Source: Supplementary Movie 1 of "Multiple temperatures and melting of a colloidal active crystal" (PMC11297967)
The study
The authors confine paramagnetic beads between two glass surfaces with swimming E. coli and study how magnetic interactions and bacterial pushing together affect the beads' arrangement and motion. The E. coli (strain AB1157, unc cluster deleted) express the light-driven proton pump proteorhodopsin, so once oxygen is used up they swim only under green light.

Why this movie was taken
It is the basic demonstration of the system, with a magnetic field switched from off to on. The field is constant, 10 mT, perpendicular to the sample plane. The beads are 4.5 µm across, in a layer about one bead thick; the bath contains the bacteria, described as swimming. Single panel, greyscale, custom inverted microscope with a 20x objective; no fluorescent marker. A label at the top gives the field state ("Magnetic field OFF" or "ON"); a clock at bottom left runs from 0 s to 51 s. No scale bar is visible in the frames supplied.

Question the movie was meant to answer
How are the beads arranged and how do they move in the bacterial bath without the field, and what, if anything, changes when it is applied?

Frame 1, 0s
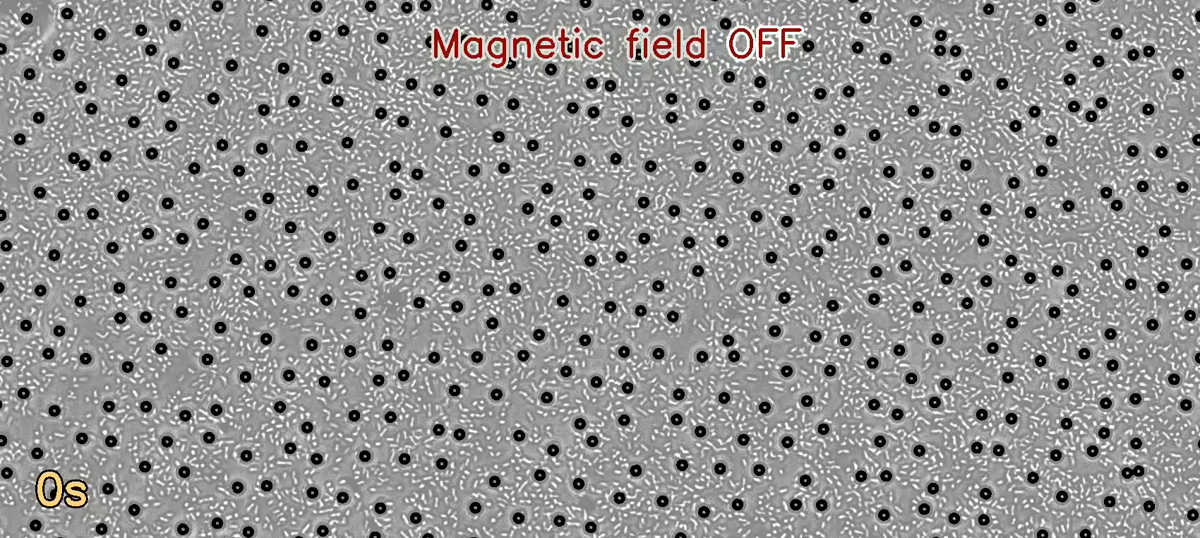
The system is a crowded bath of swimming E. coli acting on a single layer of passive beads. In these cells proteorhodopsin uses green light to pump protons out, and the returning protons turn the flagellar motors. Deleting the unc cluster removes ATP synthase, so that enzyme can neither drain the proton gradient nor rebuild it from ATP, which ties swimming closely to light once oxygen is gone. Swimmers collide with the 4.5 µm beads and stir the fluid around them, which in other bacterial baths drives bead motion well beyond thermal diffusion.

The experiment will add a competing force. A field perpendicular to the layer should magnetise the beads in parallel, so that they repel one another side by side.

With the field off, the beads are scattered without lattice order: a few pairs nearly touch, while elsewhere there are bead-free gaps several diameters wide. Nothing here suggests long-range repulsion, and no large aggregates are present, so any attraction between beads is probably weak. The bacteria, short bright rods between the dark beads, fill most of the space and point in all directions, with no obvious collective alignment. A single frame cannot show swimming or bead displacement, so the strength of the bacterial pushing remains to be seen.

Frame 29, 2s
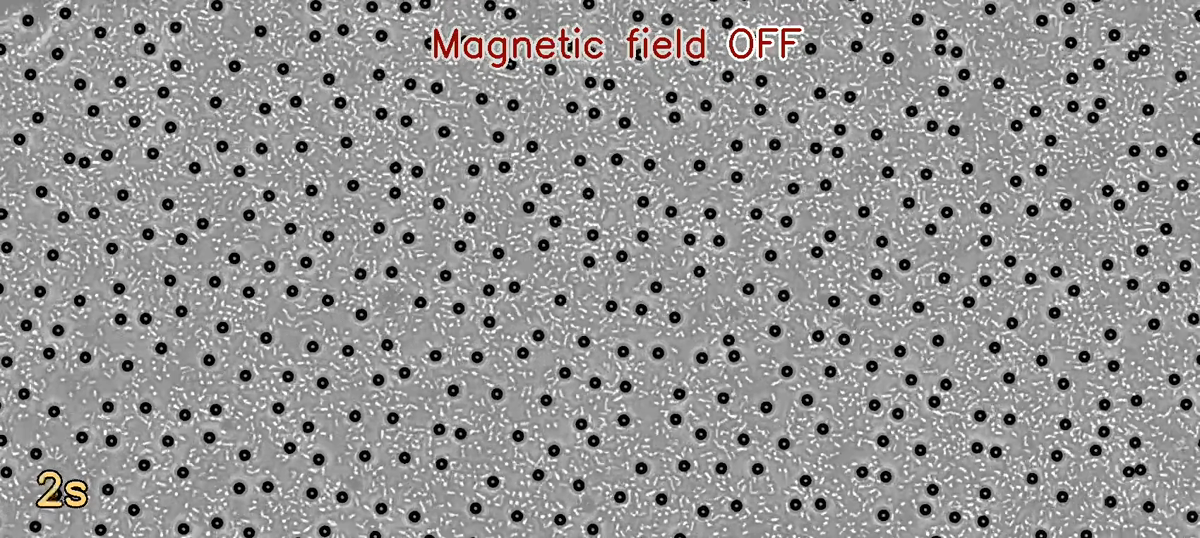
The bacteria now show that they are active: the pattern of cell bodies around the beads is reshuffled several times within these 2 s, too quickly for thermal drift of non-swimming cells and as expected of swimming *E. coli*. Single cells cannot be followed reliably, so this gives no speed.

The beads respond much more slowly. Most shift by a small fraction of their diameter and the fastest by nearly half, and they keep the same neighbours. These steps differ in direction: one close pair near the left edge opens slightly while another at the upper right closes almost to contact, so a shared flow is unlikely to dominate. Probably each bead averages many brief, randomly directed pushes and local flows from passing swimmers, leaving a small net step. Thermal motion could account for the smaller steps, so the bacterial share is not yet measurable.

With the field still off, no lattice or growing cluster appears; close approaches remain possible, consistent with no long-range repulsion.

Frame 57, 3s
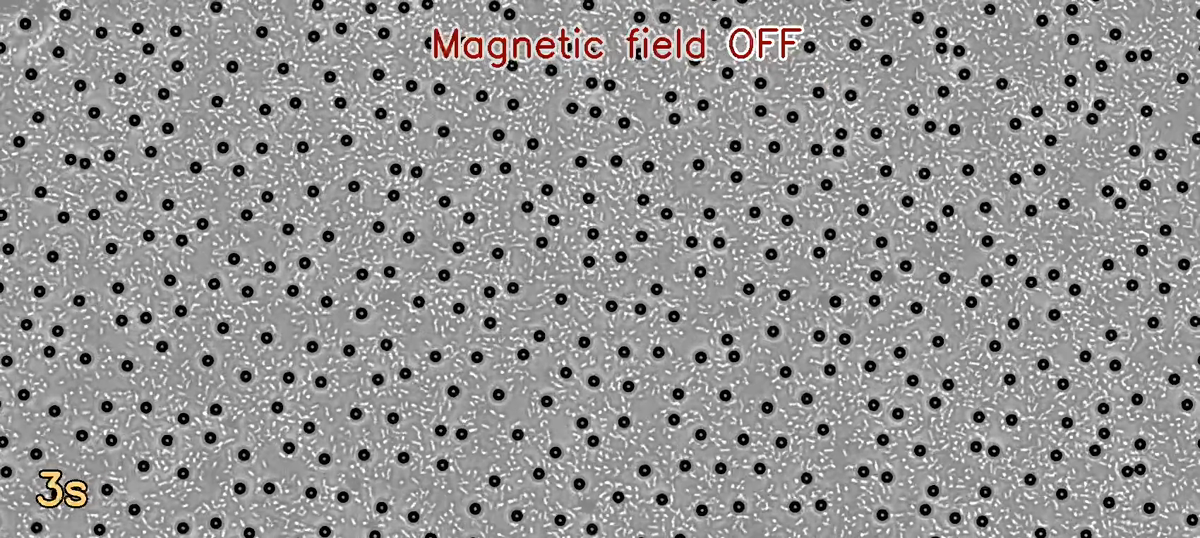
The bacteria keep stirring the bath: cell positions and orientations around the beads are again replaced within about a second, while the beads make only small steps, typically about a tenth of their diameter since 2 s and rarely more than a third, and keep nearly all their neighbours. The brief common streaking of the cells is probably vibration during capture rather than flocking: the beads shake sideways with it by less than a tenth of a diameter, and both recover within about 0.2 s.

The informative event is at the upper right, where the pair that had closed almost to contact now opens by roughly a fifth of a diameter. Those beads did not stick, which fits weak attraction at most. Other tight pairs, such as one near the lower right edge, barely change. That need not mean binding: fluid between nearly touching beads drains and refills slowly, so pairs can linger close by chance.

With the field off, heat and swimmers probably share the shuffling. The beads' mean squared displacement over 1 to 2 s is roughly twice that of bacteria-free beads under a weak field in a companion movie of the study, after scaling by bead size. That comparison is rough, because the samples differ.

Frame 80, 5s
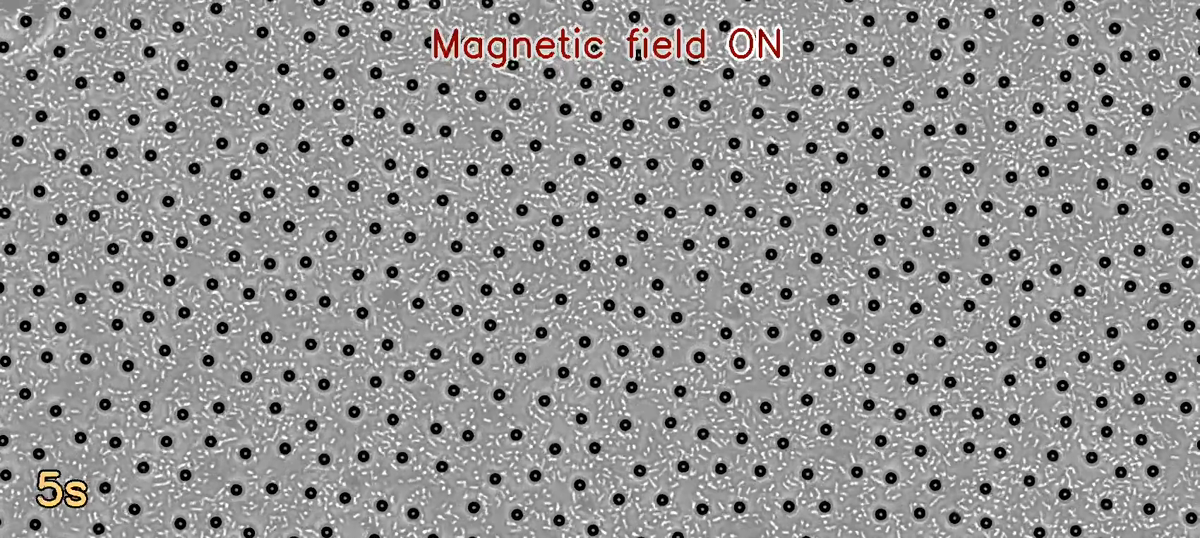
The field has come on, and the beads now repel one another across the whole layer. Magnetised perpendicular to the plane, they behave as parallel dipoles side by side. The tight pairs at the upper right, lower right and left edge, little more than one diameter apart centre to centre, open to more than two, with partners moving in opposite directions. Such simultaneous separation cannot come from a shared flow or from random bacterial pushes.

The closest pairs part fastest, at about 1.4 diameters per second within the first half second, then slow to about 0.8. At any one moment the bead velocities follow the sum of pushes expected from a dipole force that falls with about the fourth power of distance against viscous drag. Over time, however, the pairs slow far less than that law predicts at constant strength: beads at the same spacing are pushed several times harder at the end of this interval than just after switch-on. The beads' magnetisation is therefore probably still growing, perhaps because the field rises gradually. Their separation also shows that the lingering pairs were not firmly stuck.

Well-spaced beads move much less, so spacing becomes more even, but neighbours are mostly kept and no clear lattice has formed. The bacteria keep reshuffling at an unchanged rate without visible alignment, so the field probably acts mainly on the beads, while swimmers still jostle them.

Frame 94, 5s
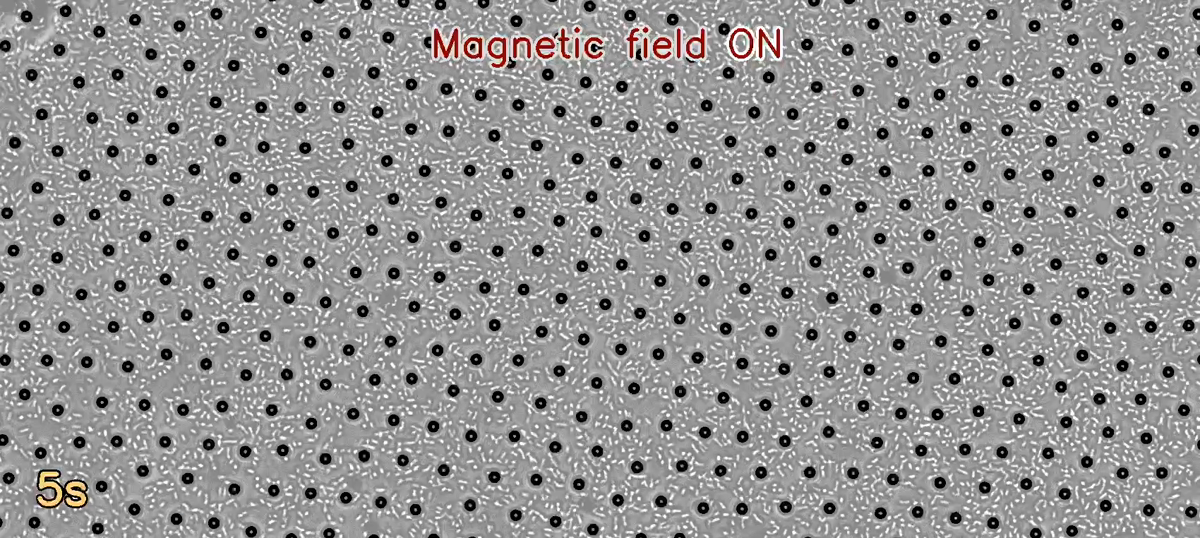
The beads are still spreading, and the layer passes its busiest moment: bead speeds across the field peak early in this interval, then fall as each bead settles where the pushes from its neighbours roughly balance. In under a second, several of the closest pairs at the upper right widen from about 2.3-2.4 to 2.8 diameters. The wide gap beside one of these pairs narrows from about 4.5 to 3.7 diameters as its beads are pushed into the open space.

Two effects compete here. Repulsion at a given spacing is still growing when the interval starts and levels off near its end, about 1.7 s after switch-on. Meanwhile, wider and more even spacing weakens and cancels the pushes on each bead, and by the end this wins: the tight pairs now open less than half as fast as at the start. Nearly all neighbours are kept, so the spacing becomes more even with little rearrangement. Rows appear locally, but uneven gaps remain and order across the layer is not established.

The bacteria keep turning over between the beads without visible alignment or clustering. Their pushes evidently do not stop the spreading at these distances; whether they slow or help the final ordering cannot be told yet.

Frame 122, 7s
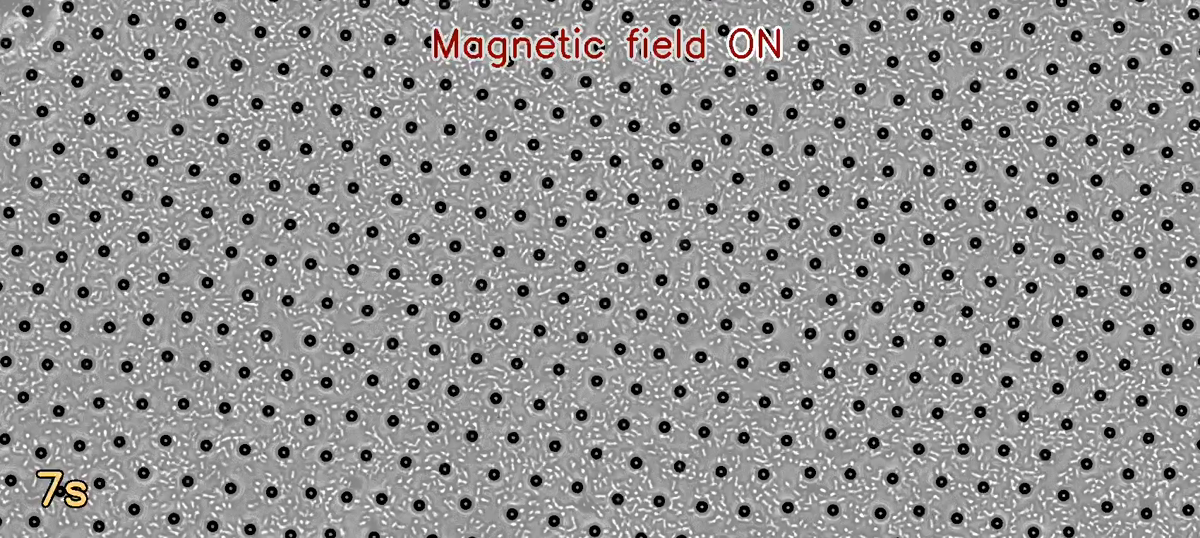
Repulsion has moved into a slow relaxation, with the beads evening out the layer by small shifts inside the cages formed by their neighbours. At the right, a pair still about 2.8 diameters apart opens gradually to 3.1, while the gap beside it closes from about 3.7 to 3.2. The bead they share moves toward the open side, as expected if unequal pushes from its neighbours are being balanced.

Each bead now has roughly six neighbours in many places, forming patches of triangular packing. Bent rows and gaps close to 3.7 diameters remain, and almost all neighbours are kept, so the initial scatter probably still shapes the pattern. Where rows are only strained, small shifts like these could straighten them; true dislocations would need beads to exchange neighbours, which is almost absent here.

The bacteria keep turning over in the spaces between beads, without visible alignment or clustering. Their pushes do not undo the spacing, so repulsion evidently dominates bead arrangement at this density. Whether swimming helps remove the remaining defects cannot be judged without a bacteria-free or unlit control.

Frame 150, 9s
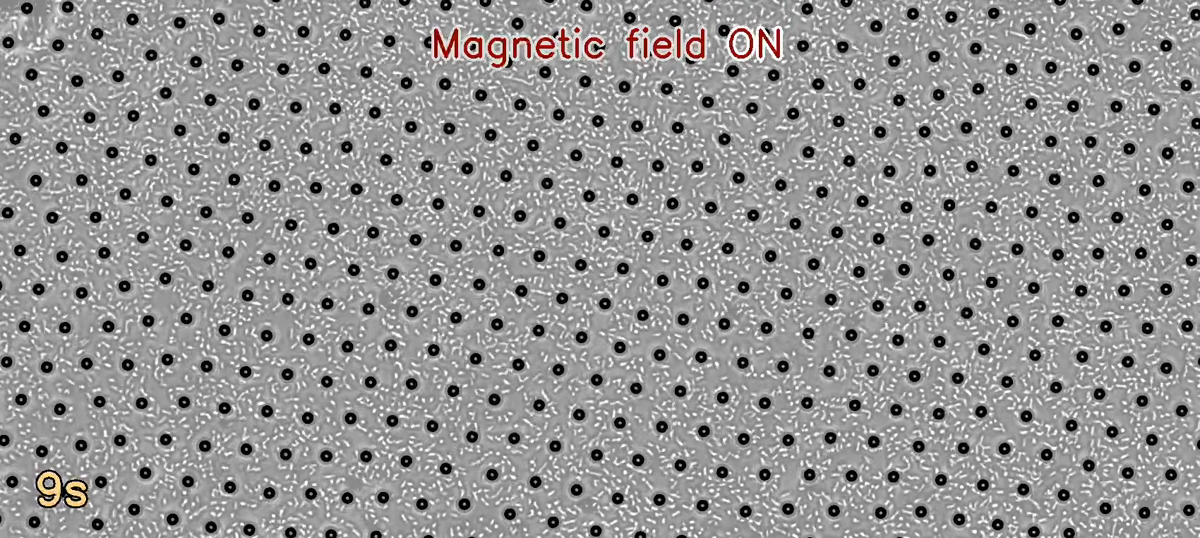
The layer is nearing force balance, and the beads now mostly jostle inside the cages of repelling neighbours, spreading little further. Most shift by only a tenth to a quarter of their diameter in about 2 s, in differing directions and with almost no neighbour exchange. A little relaxation continues near the upper right, where one bead creeps steadily by about a third of a diameter.

These steps are about as large as those made over the same time with the field off, so the cages do not yet visibly limit motion on this timescale; their restraint should show over longer times. Heat alone should move such beads less. In the study's companion movie of a 10 mT crystal with the light off, beads typically move about 0.05 diameters in 1 s, less than half as far as here, so swimmers probably supply much of the jostling.

The bacteria keep rearranging between the beads at an unchanged rate, so the field has not visibly slowed their swimming. Bent rows and a gap near 3.5 diameters persist at the right, but two seconds is too short to tell whether they are heading for repair.

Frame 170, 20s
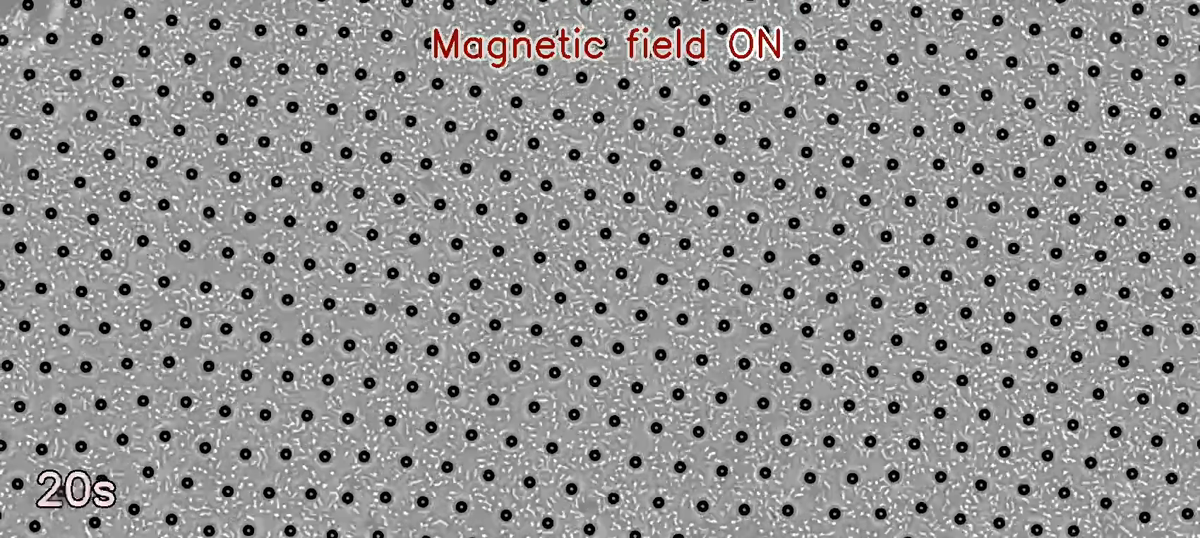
The repelling beads are still ordering, more slowly and through coordinated small shifts: neighbouring beads slide together until their rows straighten. At the upper right, a gap about a third wider than the spacing beside it shrinks to nearly the local average. Most of this closure happens by about 14 s, after which the beads mainly jitter. One bead beside the gap moves nearly a full diameter, yet neighbours there are kept, so the imbalance probably spreads elastically through the lattice rather than by beads hopping between cages.

The bends and the gap at the right therefore largely heal within seconds, without visible neighbour exchange. Kinked and curved rows remain toward the left, so the layer now looks like a triangular crystal with defects.

The bacteria keep turning over between beads without visible alignment. Their jostling does not disrupt the order; it may help beads settle, but repulsion alone could explain the healing.

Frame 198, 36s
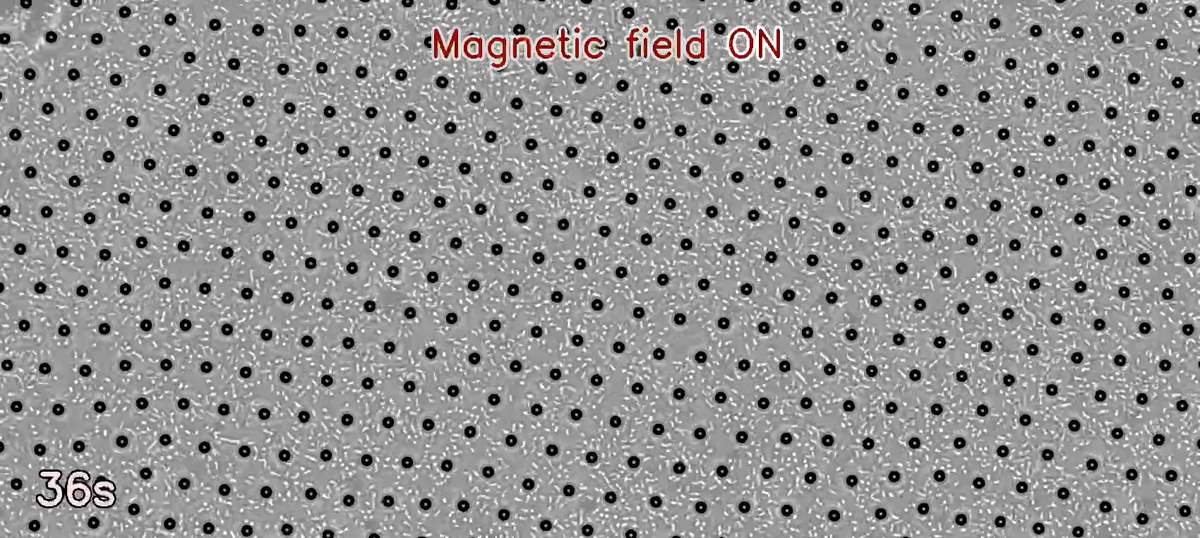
The layer has stopped ordering visibly and now fluctuates around a steady pattern, with each bead wandering inside its cage of repelling neighbours. Over 16 s most beads end within about a third of a diameter of where they began. At the right, one bead steps roughly half a diameter within 3 s, then partly returns, as expected of a restoring cage. No clear neighbour exchange occurs.

The kinked rows at the left persist almost unchanged, whereas the gap at the right had closed within seconds. That gap was probably elastic strain. The kinks contain dislocations, seen as adjacent beads with five and seven neighbours, and another sits near the lower right edge; removing them needs neighbours to be exchanged.

The bacteria keep rearranging around the beads, so swimming evidently continues, and it probably supplies most of the wandering. Over about 15 s beads here shift by 0.21 diameters (root mean square). In the companion movie at the same field and similar spacing, the value over 16 s is about 0.23 with the light on but only 0.09 with it off, when heat alone should act.

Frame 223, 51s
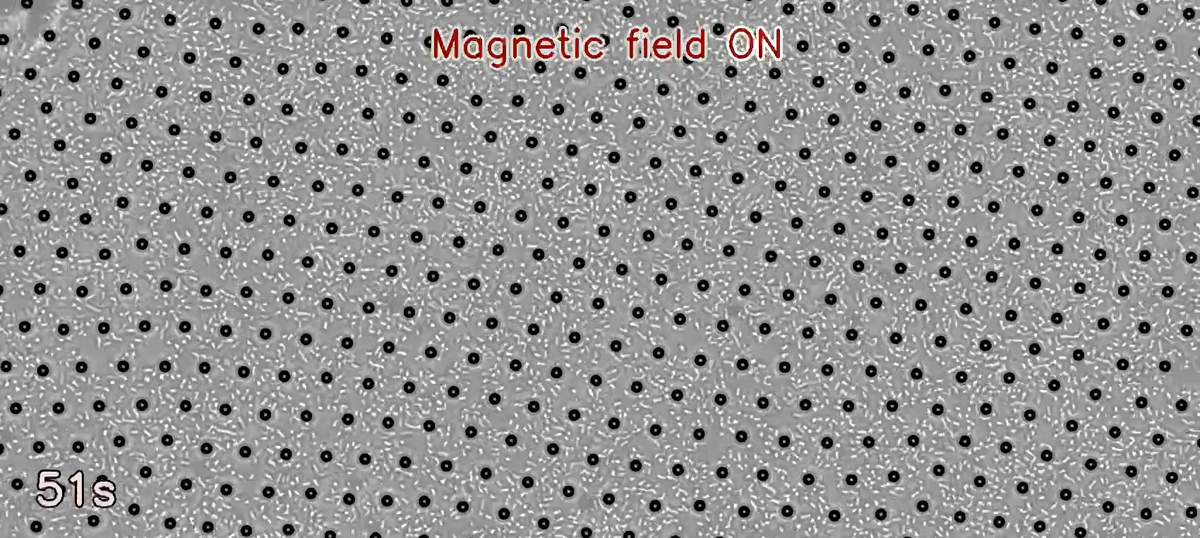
The bead lattice is in a driven steady state: magnetic repulsion holds each bead in its place, while the bath keeps it jittering. Beads sit about 3.3 diameters apart, and most end these 15 s within about a third of a diameter of where they began. Typical displacement is already about 0.15 diameters after 3 s and only 0.21 after 15 s. A freely wandering bead would more than double its displacement over that span, so the slow growth supports caging, although neighbouring beads still drift slightly together.

Nearly all neighbours are kept, with one clear exception at the left: between about 36 and 41 s one pair of beads loses contact as a crossing pair gains it, and the dislocation there shifts by about one lattice row and stays shifted. The other curved rows and kinks survive. Jostling at this strength can evidently move a dislocation a step, but does not anneal the lattice within the movie.

The bacteria still rearrange between beads at the same rate and without visible alignment, so light-powered swimming probably continues. Within this movie, the field turns irregularly scattered, locally shuffled beads into a caged, defective triangular crystal, without visibly changing the cells.

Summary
*E. coli* turn proton flow into swimming, with proteorhodopsin rebuilding the proton gradient in green light. Their collisions and flows can push beads at random, while a perpendicular field magnetises the beads so that they repel side by side.

From 0 to 3 s, field off, bacteria turned over rapidly around irregularly scattered beads. The beads took small, differently directed steps, and some pairs came almost to contact. By 5 s, field on, tight pairs had separated across the layer. Repulsion at a given spacing kept growing for about 1.7 s after switch-on, and spreading slowed as spacing became wider and more even. At 7 s beads were relaxing within cages of neighbours, and by 20 s small collective shifts had straightened many rows. From about 20 to 51 s the layer fluctuated around a triangular crystal with curved and kinked rows, spaced about 3.3 diameters, with one dislocation at the left shifting by a row. Bacteria kept rearranging throughout, without visible alignment, so the field mainly reorganised the beads, while swimming probably continued to jostle them.

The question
Without the field (0 and 3 s), beads are irregularly arranged, with close pairs and wide gaps, and make small steps in different directions. With it, they repel, spread and form a defective triangular crystal (7, 20 and 51 s), then jitter inside cages with almost no neighbour exchange.

The movie answers clearly for arrangement and for the change at switch-on. It answers only partly for motion: over 1 to 2 s, steps are similar with the field off and soon after it is on, and only the longer field-on record shows caging. The field-off period is short, and this movie alone has no control for heat; the companion light-on/off movie supplies one for the crystal. One field strength and one density also leave open how the two forces trade off.

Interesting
First, swimmers probably supply most of the caged jitter. Beads here shift about 0.21 diameters over 15 s; in the companion 10 mT crystal the value over 16 s is 0.23 lit and 0.09 unlit. Swimmers may act like an elevated effective temperature, as reported for a single magnetic bead in an *E. coli* bath (PMC5730581). Confidence is high for a bacterial share, moderate for a temperature-like description. Varying green light in steps on one lattice would show whether every bead fluctuation grows by the same factor.

Second, bacteria show no obvious build-up around beads or alignment with the rows, and the companion lit and unlit samples have similar cell profiles around beads. Spheres this small may hold swimmers only briefly. Confidence is low, since bright halos hide cells near bead surfaces. Fluorescent cells would allow contact times and density around beads to be measured, with larger beads for comparison.

Third, bacterial turnover is the same before the field, after it and at 51 s, suggesting the proton gradient is sustained and the field leaves swimming unaffected. Unlit cells in the companion movie rearrange much more slowly. Confidence is high for continued swimming and moderate for light as its power source, as oxygen in this sample is not shown. Tracking speed while dimming the light, with oxygen monitored and a strain lacking proteorhodopsin as control, would settle it.

